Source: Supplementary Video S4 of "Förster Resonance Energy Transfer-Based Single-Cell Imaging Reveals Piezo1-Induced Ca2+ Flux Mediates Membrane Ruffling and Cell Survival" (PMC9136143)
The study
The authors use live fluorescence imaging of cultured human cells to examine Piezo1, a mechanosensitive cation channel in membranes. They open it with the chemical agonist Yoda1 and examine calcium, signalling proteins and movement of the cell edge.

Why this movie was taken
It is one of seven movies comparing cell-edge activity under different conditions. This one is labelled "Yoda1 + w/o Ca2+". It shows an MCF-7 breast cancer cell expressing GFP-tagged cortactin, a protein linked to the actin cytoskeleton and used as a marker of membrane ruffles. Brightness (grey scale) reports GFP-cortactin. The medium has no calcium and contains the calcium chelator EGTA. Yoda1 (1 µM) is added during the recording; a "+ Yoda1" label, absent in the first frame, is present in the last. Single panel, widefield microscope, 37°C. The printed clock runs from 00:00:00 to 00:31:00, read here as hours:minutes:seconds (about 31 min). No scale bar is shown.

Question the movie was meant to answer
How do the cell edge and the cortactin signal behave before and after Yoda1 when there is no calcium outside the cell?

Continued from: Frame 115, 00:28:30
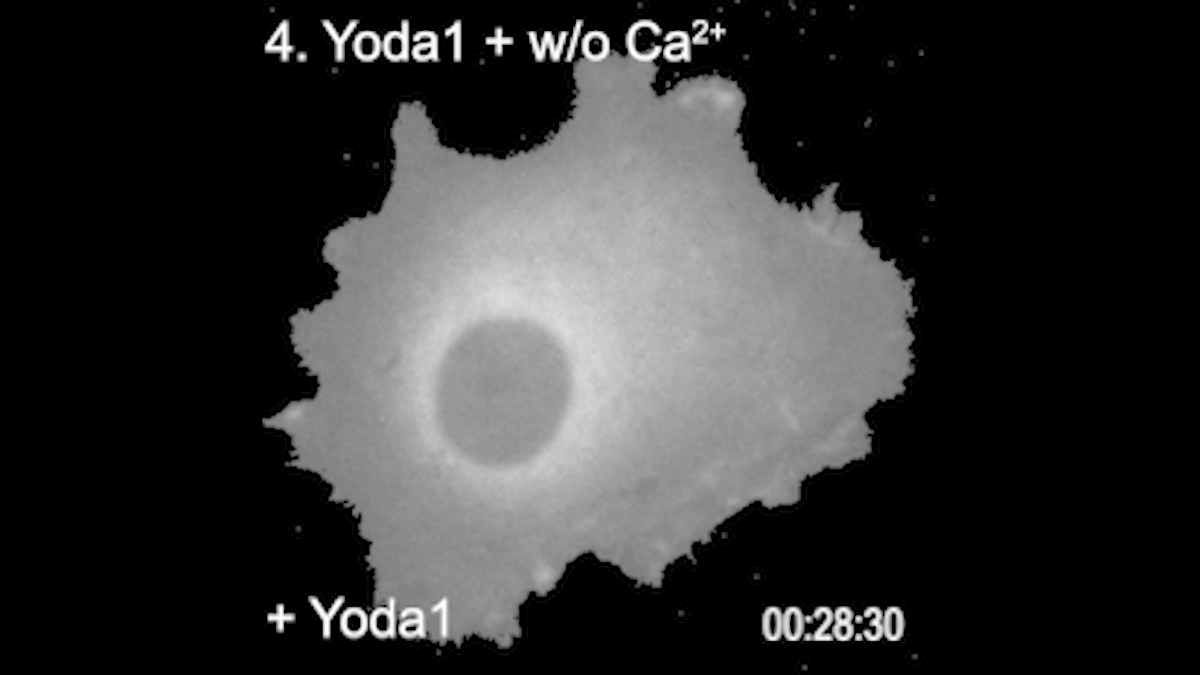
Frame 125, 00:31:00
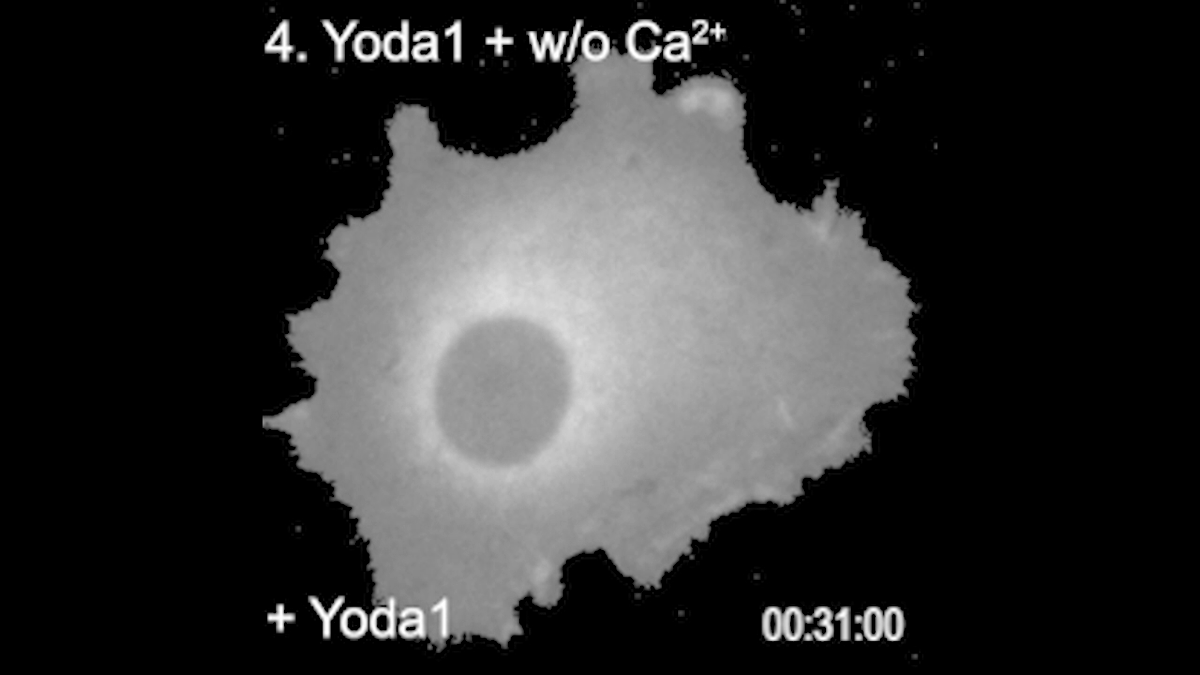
The cell ends the recording, 26 minutes after Yoda1, still making small, separate ruffles and no continuous one. At the active upper corner, the cortactin arc thickens into a broad, curved band set slightly behind an almost stationary margin. Branched actin is therefore probably accumulating in a ruffle that lifts or folds back rather than pushing the cell outward.

In the lower notch, the edge beside the cortactin patch starts to bulge by about 29:00-29:30 and forms a small lobe, while the patch lengthens toward it and only becomes more diffuse at 31:00. Cortactin-rich assembly and protrusion therefore overlap here. A faint cortactin band also forms behind the nearby lower margin as it fills slightly, while enrichment at the pointed nuclear-side corner fades.

Without external calcium, then, this cell gathers cortactin only locally and shows no prompt, edge-wide ruffling. It did spread by about 6-7%, mostly between 06:00 and 21:00. In the companion recording with calcium, Yoda1 was followed within about two to four minutes by ruffles around most of the edge and an area gain of more than a quarter, whereas the recording labelled control changed little. This supports a need for calcium entry for the broad response, although these are single cells and channel opening was not measured.

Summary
Cortactin binds Arp2/3 and stabilises branched actin, so its gathering at the edge reports ruffles and protrusions. Piezo1 opened by Yoda1 would normally admit calcium; here EGTA and calcium-free medium should leave almost none to enter. Before Yoda1 (00:00-04:30), this MCF-7 cell kept its area within about half a percent, with diffuse cortactin and weak remodelling mainly along the lower margin, near a cortactin streak and curved band. Yoda1, labelled from 05:00, brought no prompt ruffling. From about 06:00, however, the cell spread slowly, first along the lower margin and then also on the nuclear side, gaining about 6% by 21:00 before levelling off. Cortactin gathered only in separate patches: a focus in the lower notch and the base of spikes beside the broad lobe by 16:30, a small nuclear-side lobe around 19:00, and a finger at one upper corner that extended by 24:00. Cortactin filled that finger only after it had extended, building the strongest band by 31:00, probably a ruffle lifting or folding back.

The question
The movie answers the descriptive question clearly for this cell. Without external calcium, the edge shows weak local remodelling before Yoda1 (00:00-04:30) and no prompt or edge-wide ruffling afterward. The 05:30 and 08:30 frames show the missing early response; 16:30, 24:30 and 31:00 show cortactin gathering only in small patches. The edge is not silent: a slow net advance begins within about two minutes of the Yoda1 label, and local activity becomes stronger late, so a calcium-independent drug effect remains possible. In the companion recording with calcium, ruffles surround most of the edge within about two to four minutes of Yoda1 and the area grows by more than a quarter; the recordings labelled control and Piezo1 knockdown change by only about 2% or less. Together these support a need for calcium entry for the broad response. In A431 cells, Yoda1 did not raise cytosolic calcium in calcium-free solution [PMC9012786]. More cells, and evidence that the channels opened here, are still needed.

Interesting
1. The cell spreads by about 6-7% after Yoda1 with almost no cortactin rim, and then builds one strong ruffle at an upper corner (24:30-31:00). The spreading could be sodium entry or altered voltage, a response to the solution addition, prolonged calcium removal, or chance. The growth is clear; its cause is uncertain. Vehicle-treated and Piezo1-knockout cells in the same calcium-free medium, with a Rac sensor, would separate these.

2. The cortactin streak flickers throughout and turns to a steeper angle, while the curved band weakens after about 07:00, breaks into flecks and does not recover as the lower margin moves away from it. The band could mark an older edge being left behind, and the streak a membrane fold or a site of repeated actin assembly. I am moderately sure of the changes, less sure what the structures are. Confocal stacks with actin and membrane markers would show which.

3. Cortactin and protrusion do not keep a fixed order. The upper finger and the ragged nuclear-side flap extend before cortactin gathers, the pointed nuclear-side corner advances with none clearly visible, and the lower notch holds cortactin from about 13:00 but bulges only from about 29:00. Adhesion or contractile tension may restrain the notch. This is a guess from a few sites. Paxillin and myosin imaging, with local myosin inhibition, could test it.

